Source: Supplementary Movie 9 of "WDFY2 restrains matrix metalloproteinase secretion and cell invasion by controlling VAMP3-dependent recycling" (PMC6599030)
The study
The authors ask what the endosomal protein WDFY2, which has a lipid-binding FYVE domain and WD40 repeats, does in endosomal sorting. One cargo they follow is MT1-MMP (MMP14), a membrane-bound matrix metalloproteinase that is taken up by endocytosis and partly recycled to the plasma membrane. Most of the live imaging is in hTERT-RPE1 cells (human); the line is not stated for this movie but is probably the same.

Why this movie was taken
To follow the cargo and WDFY2 together in living cells. Green is GFP-MT1-MMP, red is mCherry-WDFY2; where both signals overlap the merge looks yellow or orange. No drug treatment or knockout is mentioned. It is a single panel, a small cropped region showing endosomes, imaged by deconvolved widefield microscopy. The printed clock runs from 0 to 60 sec over 31 frames, so about 2 s per frame in this file, although the description says images were acquired every second. Scale bar 1 µm.

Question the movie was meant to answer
Where are MT1-MMP and WDFY2 relative to each other on endosomes, and does their distribution change over a minute?

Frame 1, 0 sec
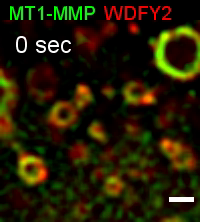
Endosomes in this cell are handling MT1-MMP, a transmembrane protease that, once internalised, is either carried back to the plasma membrane or sent on toward lysosomes. From other work, recyclable cargo leaves endosomes through narrow tubules and small carriers drawn out of the limiting membrane, while cargo bound for degradation is sorted into intraluminal vesicles. WDFY2 is cytosolic and docks through its FYVE domain on PI3P, the lipid that marks early endosomes; its WD40 repeats probably hold partner proteins. The movie asks whether WDFY2 shares membrane with this cargo, and whether it sits where cargo could exit.

At the start, most clear ring-shaped endosomes carry both proteins on their limiting membrane, around lumens largely free of MT1-MMP, so much of the protease is still available for recycling. The endosomes differ mainly in cargo: the largest, almost 2 µm across, holds roughly two to three times the MT1-MMP of most smaller rings but a similar density of WDFY2, which is spread more evenly around it than the cargo is. On smaller rings of about 1 µm WDFY2 concentrates at one side, including a spot shared with MT1-MMP beside the large endosome. The lower-left endosome has such a patch and, opposite it, a thin WDFY2-bearing thread. A small MT1-MMP-positive bump with WDFY2 near its base touches the large endosome; it could be an emerging carrier or a docked vesicle, which one frame cannot settle.

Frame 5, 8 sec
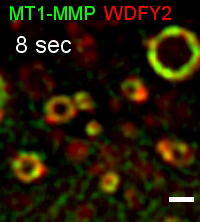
WDFY2 holds stable domains on some endosomes while the organelles themselves jostle, which suggests local retention rather than random brightness. On the small endosome beside the largest one, the WDFY2-rich patch keeps to the same side throughout these 8 s, and the lower-left endosome likewise keeps its WDFY2-rich edge. Cytosolic FYVE proteins usually exchange quickly with membrane, so a patch this steady probably marks a lasting local binding site, such as a PI3P-rich or partner-bound subdomain.

On the largest endosome, MT1-MMP fades from the bump, a separate MT1-MMP spot lies just beyond it at 6 s, and a short projection carrying WDFY2 remains at 8 s. This fits a carrier leaving from a WDFY2-marked site, but no neck or continuous track shows it, and a passing vesicle could look the same. The ring stays rich in MT1-MMP.

The small vesicle touching the central endosome shifts around its rim without visibly merging, so tethering is possible.

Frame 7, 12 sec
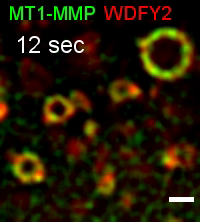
The largest endosome keeps a lasting exit-like site on its membrane. Its short projection carries MT1-MMP at the tip again by 10 s, with more WDFY2 toward the base, and at 12 s a shorter bump remains. Because the projection moves with the endosome as it shifts, it is probably attached membrane, which weakens the passing-vesicle reading for this structure. Cargo may be refilling one tubulation site, though no carrier is seen to detach.

The neighbouring small endosome keeps its WDFY2 patch as the patch swings slightly around the rim, and that side is drawn into a point with some MT1-MMP by 12 s. A spot carrying mainly WDFY2 lies just beyond without a visible link, so its origin is unknown. The lower-left endosome becomes pointed at 10 s and by 12 s again bears a WDFY2-rich projection opposite its main patch, on the side where the thread left it at 0 s, so it seems to hold two WDFY2 sites rather than one. Motor pulling along microtubules could cause such shapes; docked vesicles or tilting could mimic them.

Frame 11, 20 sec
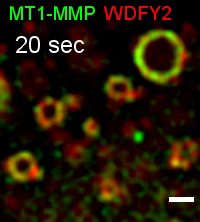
Endosomal membrane is being pulled out and relaxing within seconds, with WDFY2 concentrated at several of these sites. The small endosome beside the largest one extends its WDFY2-rich patch into a short, bent projection by 20 s, with MT1-MMP mainly near the base. This strengthens the idea that the patch marks a tubulating subdomain, though a docked vesicle remains possible. The central endosome's WDFY2-rich side, present since the first seconds, is drawn into a corner at 14–16 s and relaxes by 20 s as the enrichment fades, so not every pulled site need yield a carrier.

The largest endosome loses its projection by about 16 s, so the site I called lasting was transient; retraction, scission or rotation out of focus could explain it. Its opposite rim at 20 s carries only slightly more WDFY2, and about a third less MT1-MMP, so the change there is mainly in cargo. The lower-left endosome keeps its WDFY2 patch, with a little MT1-MMP just beyond.

A compact MT1-MMP spot with almost no WDFY2 brightens away from the rings from 14 s. It could be a carrier that has shed WDFY2, but it stays within about 0.1 µm, so it is not being transported along a track, and it may simply have come into focus.

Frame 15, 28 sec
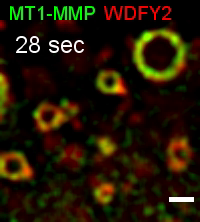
Two endosomes keep WDFY2 concentrated at a single, persistently deformed site. On the small endosome beside the largest one, the bent projection shortens into a blunt bulge by 22 s, then sharpens into a cone by 28 s, with WDFY2 on the same side throughout and some MT1-MMP at its base. The lower-left endosome keeps its main patch too and becomes teardrop-shaped around it. Repeated reshaping at one spot fits a lasting tubulation domain under intermittent pull, probably from motors or actin. A dim WDFY2 streak, over 1 µm long, curves away from the cone at 28 s; it is probably a thin tubule, with no MT1-MMP near the cone and only a trace at its far end, so WDFY2 membrane here reaches well beyond the cargo.

The vesicle touching the central endosome shows its own small lumen at 26 s, favouring a docked compartment over a bud. By 28 s it appears as separate MT1-MMP-rich and WDFY2-rich spots, through breakup, fusion or tilting. The lower-right endosome, which carried a WDFY2-rich lobe at one side until about 20 s, now has WDFY2 spread around its ring, so some domains disperse while others persist.

The WDFY2-poor MT1-MMP spot elongates and fades from 24 s, consistent with a carrier leaving focus.

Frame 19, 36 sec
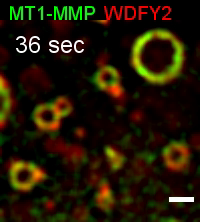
WDFY2 stays with the same membrane sites as they change shape, which strengthens the case for a stable tubulation domain. The cone on the small endosome beside the largest one stretches into a tapering projection at 30–32 s, and at 30 s MT1-MMP reaches almost to its bright tip, so cargo can enter this membrane. By 34–36 s the brightest WDFY2 gathers in a bulb near the rim, but a dimmer WDFY2 tail runs on about 1 µm past the rim, beyond the MT1-MMP. The tubule has therefore not retracted; it is thin, and cargo fills only its proximal part. The lower-left endosome travels about 0.6 µm with its patch attached, rounded at 30–34 s and pointed again at 36 s, while its opposite WDFY2 site brightens, as expected if motors or actin pull at both. A smaller endosome below also elongates, with WDFY2 at one end and more MT1-MMP toward the other. On the largest endosome a thin spike with both proteins appears at 30 s on the side of its earlier projection, then is lost again.

The central endosome's neighbour now resolves as a small ring with its own lumen and both proteins, so its split appearance at 28 s was probably tilt rather than breakup. The two lumens stay separate, which fits tethering without completed fusion.

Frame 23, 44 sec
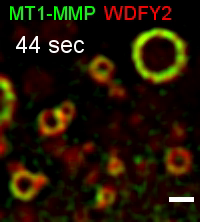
The small endosome beside the largest one draws its WDFY2 tubule out to its most distinct form so far, reaching more than 1 µm past the rim at 38–40 s. WDFY2 lines it along its length, whereas MT1-MMP occupies mostly the proximal part and is near background toward the tip. By 42 s the tubule has thinned and the endosome is drawn into a teardrop; by 44 s the body is round, its WDFY2 patch has weakened, and WDFY2 has collected in a bulb about 1.2 µm from the endosome's centre with some MT1-MMP, at roughly 40% of the ring's level. Rounding of the body with membrane gathered beyond a narrow neck is what incipient scission would look like. But WDFY2 in the neck remains well above background, so the bulb is probably still attached; blur could fill a very narrow gap. Beading of a tubule under pull from motors or actin fits as well as a carrier about to leave.

The lower-left endosome is pulled at two corners by 40 s, and at 44 s carries WDFY2-rich protrusions at both; the second, at its long-standing opposite site, is poor in MT1-MMP. The central pair stays docked with separate lumens.

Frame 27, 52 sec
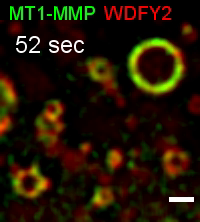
The small endosome beside the largest one keeps its WDFY2 tubule, so the bulb at 44 s was not a released carrier: by 46 s a broad WDFY2-bearing projection joins it to the body, though re-docking cannot be excluded. The projection thins by 50 s, then at 52 s forms a tapering tubule of more than 1 µm with a bulbous tip, rich in WDFY2 but with little MT1-MMP beyond its base. WDFY2 can evidently occupy such tubules with little visible cargo. The patch at the tubule's root is weak through these seconds, as if WDFY2 had been spread along the drawn-out membrane, or the body had tilted.

The lower-left endosome retains its WDFY2 patch and by 52 s is drawn into several points, including a new spike carrying MT1-MMP, as multiple pulling sites would produce. On the largest endosome, MT1-MMP falls to about half its usual level along one arc of the rim at 50–52 s while WDFY2 there is only 10–15% higher, so the apparent WDFY2 patch is mostly a gap in cargo: the two proteins vary independently on one membrane.

The docked vesicle shifts around the central endosome, which turns irregular at 52 s, through deformation or tilt; the vesicle keeps its own lumen.

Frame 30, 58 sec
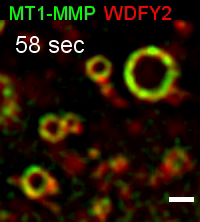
Endosomes are still drawing WDFY2-rich membrane out at persistent sites, and the largest one now gains a new contact. It shifts while a small WDFY2-rich vesicle with a trace of MT1-MMP moves toward it; the vesicle shows its own lumen at 54 s, touches the rim at 56 s and lies against it at 58 s with a small lumen still faintly visible. This looks like docking, with no sign that the membranes have mixed.

On its small neighbour, the WDFY2 patch at the tubule's root is bright again at 54–56 s, while the neck beyond dims to about half the brightness of a distal segment lying about 1.6 µm from the endosome's centre and lacking MT1-MMP. This is the strongest candidate for a break so far. At 58 s, however, a bead carrying MT1-MMP at about half the ring's level bridges body and distal segment, which favours a thin, intermittently resolved neck that cargo has now entered further than at 52 s.

The lower-left endosome grows a third WDFY2-rich point at 54–56 s; by 58 s its body has rounded, it keeps its patch and a thin opposite projection, and a fine WDFY2-bearing tubule roughly 1 µm long leaves its underside with some MT1-MMP toward the tip. The lower-right endosome grows a beaded WDFY2-rich tail. The central ring is round again, so its irregularity was probably tilt or defocus, with its partner still separate.

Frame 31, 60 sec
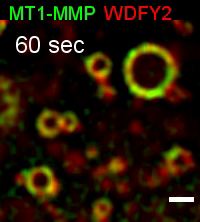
The small endosome beside the largest one ends the minute with its WDFY2 tubule still engaged. The distal segment seen at 58 s is gone, and a WDFY2-rich neck now joins the body to a compact bulb carrying some MT1-MMP. This supports a persistent connection and probably reflects retraction, although the distal tip could have detached or left focus. The body also forms an MT1-MMP-bearing corner on the opposite side, as if pulled from two directions.

The vesicle at the largest endosome still shows a small lumen, consistent with docking without completed fusion. The lower-left endosome keeps its WDFY2 patch, a WDFY2 spot opposite is linked to it by MT1-MMP-bearing membrane, and its fine tubule still extends from the underside. The lower-right endosome is richer in MT1-MMP on one side and WDFY2 on the other.

Over the minute, the two proteins share endosomal membranes, while WDFY2 concentrates at changing projections that MT1-MMP enters variably. Delivery to the plasma membrane was not seen, and WDFY2's role in sorting remains untested here.

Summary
Endosomes hold internalised MT1-MMP in their limiting membrane while WDFY2 docks there, in other work through FYVE binding to PI3P. Recyclable cargo is known to leave such organelles through tubules. Throughout the minute, most clear rings carried both proteins around lumens with little MT1-MMP. The largest endosome held more MT1-MMP than the others but a similar WDFY2 density, spread more evenly than its cargo; its projection was present to 14 s and lost by about 16 s. Its small neighbour kept a WDFY2-rich site that sharpened by 12 s, bent outward at 20 s, bore a dim streak at 28 s, and from 34 s carried a thin tubule reaching about 1 µm or more past the rim at 36, 38–40 and 52 s, more compact at 60 s. The lower-left endosome kept a WDFY2 patch and a weaker opposite site, was drawn into several points by 52 s, and extended a fine tubule at 58–60 s. Motors or actin probably supply the pull. Bulbs and dim necks at 44 and 54–56 s were each followed by clear continuity, so scission was not established, and no carrier was seen reaching the plasma membrane.

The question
MT1-MMP and WDFY2 share endosomal membranes but are not uniformly mixed: both line the same rings at 0, 36 and 60 s, while WDFY2 concentrates at edges and projections. Their distribution changes over seconds. WDFY2 domains change shape and length, and MT1-MMP enters them variably: near background in the distal tubule at 38, 42 and 52 s, but present at about a third to a half of the ring's level in the bulb or bead at 44, 58 and 60 s. The overall pattern of shared rings persists.

The movie answers the question clearly for shared membranes and partly for dynamics, because thin necks, focus changes and 2 s sampling obscure connections, and a small constant offset between the two channels makes thin WDFY2 fringes on one side of a ring unreliable. It does not show that WDFY2 sorts MT1-MMP, or whether these tubules recycle it.

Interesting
WDFY2 domains outlast individual shapes. The small endosome's site kept its side through repeated stretching, suggesting a stable scaffold under intermittent pull. Confidence in the persistence is high, in the mechanism low. In a companion movie of the same study the actin regulator Coronin1B sits beside or on such WDFY2 patches; elsewhere WASH-dependent endosomal actin is needed to recycle MT1-MMP (PMC6028553), and the motor adaptor JIP4 marks tubulating sites on PI3P-positive macropinosomes (PMC8325962). Both forces are therefore plausible. FRAP of WDFY2, a PI3P probe, and acute nocodazole or Arp2/3 inhibition would separate lipid retention from force.

WDFY2 tubules can contain little MT1-MMP (38, 42 and 52 s). WDFY2 may mark a tubule before cargo enters, or restrict entry. Confidence is moderate, since dim cargo in thin membrane could be missed and tagged proteins may be overexpressed. Faster super-resolution imaging of endogenously tagged proteins, with cargo measured per tubule with and without WDFY2, would test this.

The central endosome and its small partner stayed together for the minute, with separate lumens whenever resolved (36, 60 s). This could be stable tethering or stalled fusion; confidence is high for association, low for cause. Photoactivating cargo or loading a lumenal dye in one partner would test mixing, and depleting tethers such as CORVET, which is required for fusion between early endosomes (PMC5824891), would test the link.

